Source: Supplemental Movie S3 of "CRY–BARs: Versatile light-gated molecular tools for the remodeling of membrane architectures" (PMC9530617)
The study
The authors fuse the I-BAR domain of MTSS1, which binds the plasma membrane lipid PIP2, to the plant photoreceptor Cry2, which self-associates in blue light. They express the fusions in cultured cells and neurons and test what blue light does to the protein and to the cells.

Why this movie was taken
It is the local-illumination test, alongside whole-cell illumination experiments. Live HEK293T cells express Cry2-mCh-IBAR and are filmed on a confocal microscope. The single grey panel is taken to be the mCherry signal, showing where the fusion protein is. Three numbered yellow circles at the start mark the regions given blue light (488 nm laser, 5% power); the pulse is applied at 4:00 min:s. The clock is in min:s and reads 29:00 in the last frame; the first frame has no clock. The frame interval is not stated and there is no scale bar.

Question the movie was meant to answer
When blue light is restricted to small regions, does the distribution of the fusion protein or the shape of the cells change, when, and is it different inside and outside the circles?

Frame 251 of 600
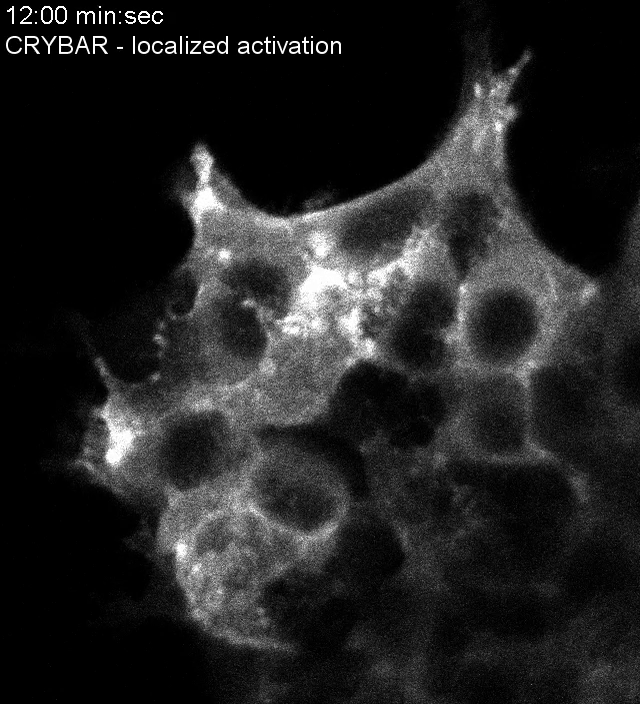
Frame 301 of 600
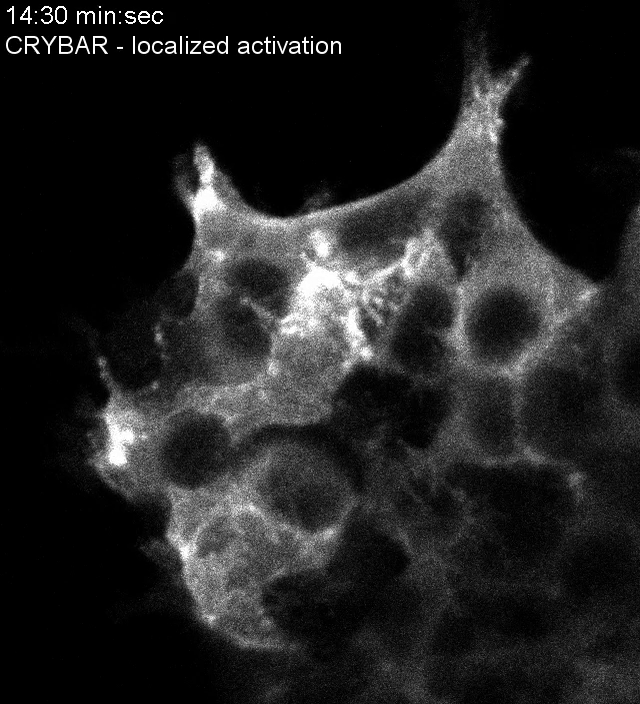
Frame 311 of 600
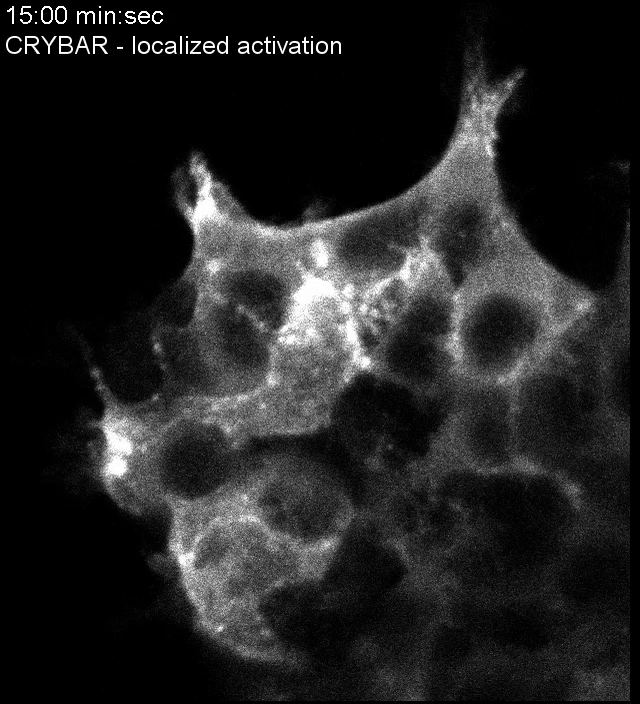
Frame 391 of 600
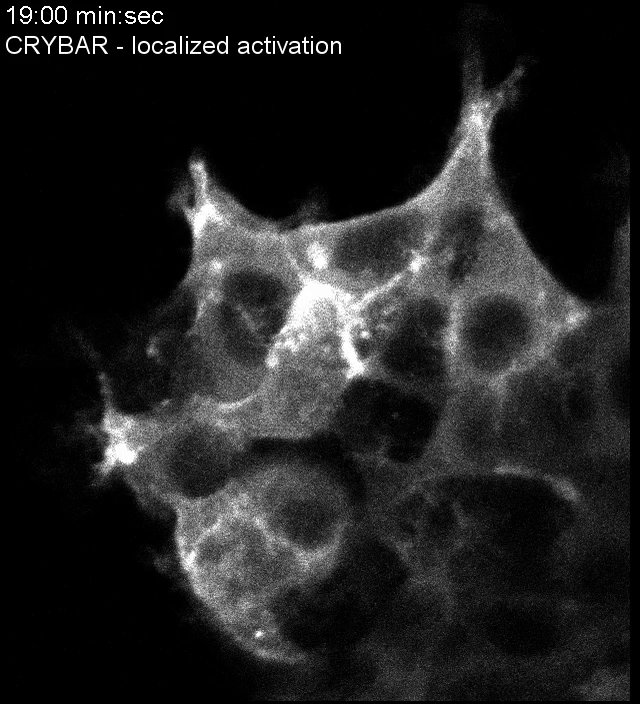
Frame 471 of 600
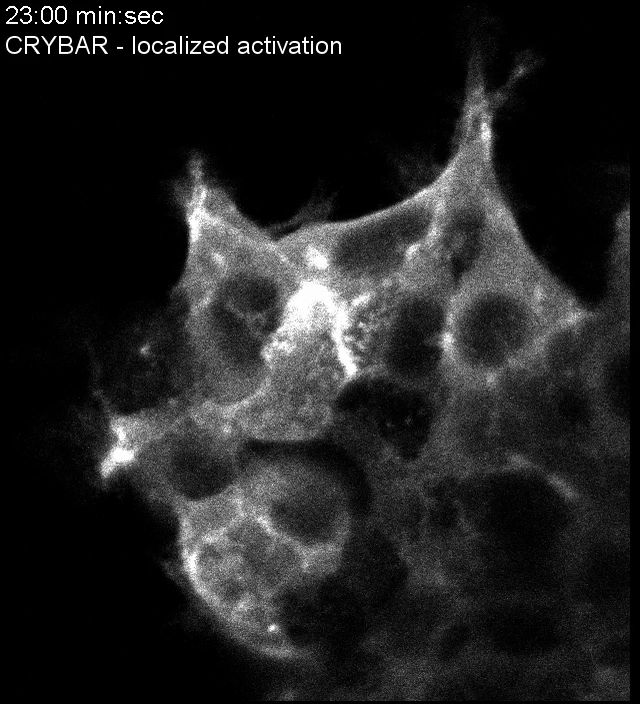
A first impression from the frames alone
A cell contact passes from ladder-like strands to beads around dark pockets, then to a dense block. Seen: strands cross dark gaps at 13:00-14:30, give way to rounded beads by 15:00, and crowd around dark pockets at 22:00-27:00 as the thick border shortens into a block. Inference: this could be interdigitating, finger-like membrane opening and then contracting, I-BAR-coated tubules that break into vesicles, or vacuoles pressing on the contact. The speed of the strand-to-bead change would suit tubule fragmentation, but a focus shift through folded membrane would look similar.

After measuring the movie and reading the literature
Folded cell border shifts between strands and dots
At one cell border away from the lit spots, strands, dots and dark gaps come and go while one bright arm disappears, but no strand could be followed turning into dots, and the supposed switch falls on a break in the recording.

The claim needs a strand that can be followed into beads, and that test came out against it: none could be followed, and bright objects are no less elongated after the supposed switch than before. This is one contact in one movie, and the full sequence appears in none of five other movies.

Something is there. Beside the bright central patch, strands cross dark gaps at 13:00-14:30, dots lie in the same place at 15:00-19:00, and a crowded dot-and-ring texture follows. Bright objects rise from about five to twelve, but they also rise in a lower-right area and fall in two others, so the rise is not special to this contact. The clearest change is loss of the upper arm of the border between 12.5 and 25 min. The lower ribbon shortens and dims, so it does not end as a denser block.

The reader's speed argument fails. Between 14:30 and 15:00 the picture jumps, and the whole field matches its predecessor worse than at any other step; I infer a join between recordings. A measurement limits that explanation too: after local alignment the contact's own change ranks only seventh of 53 steps, and sharpness is unchanged. So the break makes timing unsafe, but it did not demonstrably create the dots.

Light is a weak cause. Gaps are visible before the pulse, and turnover is no faster just afterwards, although it is faster from about 9 min. The paper's unlit regions stay flat. Against this, whole-cell light turns fingers at overlaps into dots in movie S1B, so stray or diffusing activation remains possible.

The best reading, untested without z-stacks or dye, is an ordinary folded contact seen in one optical section while cells move. MTSS1 is known on curved, moving junctional folds in epithelial cells, the nearest work I opened. I-BAR-coated filopodia are known to retract. Vacuoles deserve slightly more weight than I first gave them: cavities form in movie S2, and Figure S2A shows round dark holes in ezrin-GFP after light. Yet the gaps here precede light, and their grey level decides neither way.

The paper does not describe this contact, and Figure 5 crops most of it away. What is left as new is a description of one contact, without a cause.

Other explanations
1) Recording break or small focus change creating the apparent switch: contributor, not exclusive of the main reading, about 0.4. For: field-wide discontinuity at that step. Against: contact only 7th of 53 after local alignment; contact sharpness unchanged, 11.09 to 10.89; dots persist afterwards.
2) Stray or diffusing light response retracting I-BAR fingers: 0.17. For: fingers become dots in mmc2; increase follows light. Against: unlit site, no step at 4:00, Fig 5B unlit areas flat.
3) I-BAR tubules fragmenting: 0.05. For: dots follow strands. Against: 0 followed; pattern correlation falls to 0.69 over two intervals; shape unchanged.
4) Vacuoles or trapped fluid pressing on the contact: 0.13. For: rimmed cavities in mmc3; round dark holes in ezrin-GFP after 20 min light in Fig S2A, not evident in the Cry2-mCh control image. Against: gaps predate the pulse; no dye. Pocket floor 21-45 grey, outside 0, adjacent nucleus 11-17, which decides neither way at this resolution.
The remainder is other or unknown.

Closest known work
PMC10173786, opened in passages, nearest: MTSS1 at dynamic curved folds of MDCK adherens junctions, about 80 nm thick, 800 nm long, 850 nm wide. Same: MTSS1 with folded, moving contacts. Differs: full-length MTSS1, epithelium, no Cry2; passages read show no ladder-to-dot sequence. What is left as new: only the descriptive texture at one HEK293T contact.
PMC2682576, opened in passages: IRSp53 I-BAR filopodia retract or lose actin; B16F1 cells, not contacts.
PMC9530617, source, opened: light-driven filopodial clustering and retraction, not at an unlit contact.
PMC4634128, abstract only: IRSp53 I-BAR phase separates along nanotubes in vitro; a lead, not tested.
PMC3313965, abstract only: Mtss1 in junction stability.

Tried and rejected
Aspect ratio and elongated fraction as strand-to-bead measures: no change. Kymograph: no continuous strand-to-bead track. Duplicate images as cause of the every-sixth similarity: noise not shared, about 0.02. Pure layout shift as cause of the 15:00 step: field-wide drop remains after correction. Break as full cause of the local change: contact only 7th of 53. Bead count as specific to the contact: also rises in a lower-right box. Pocket growth: modest rise then fall.

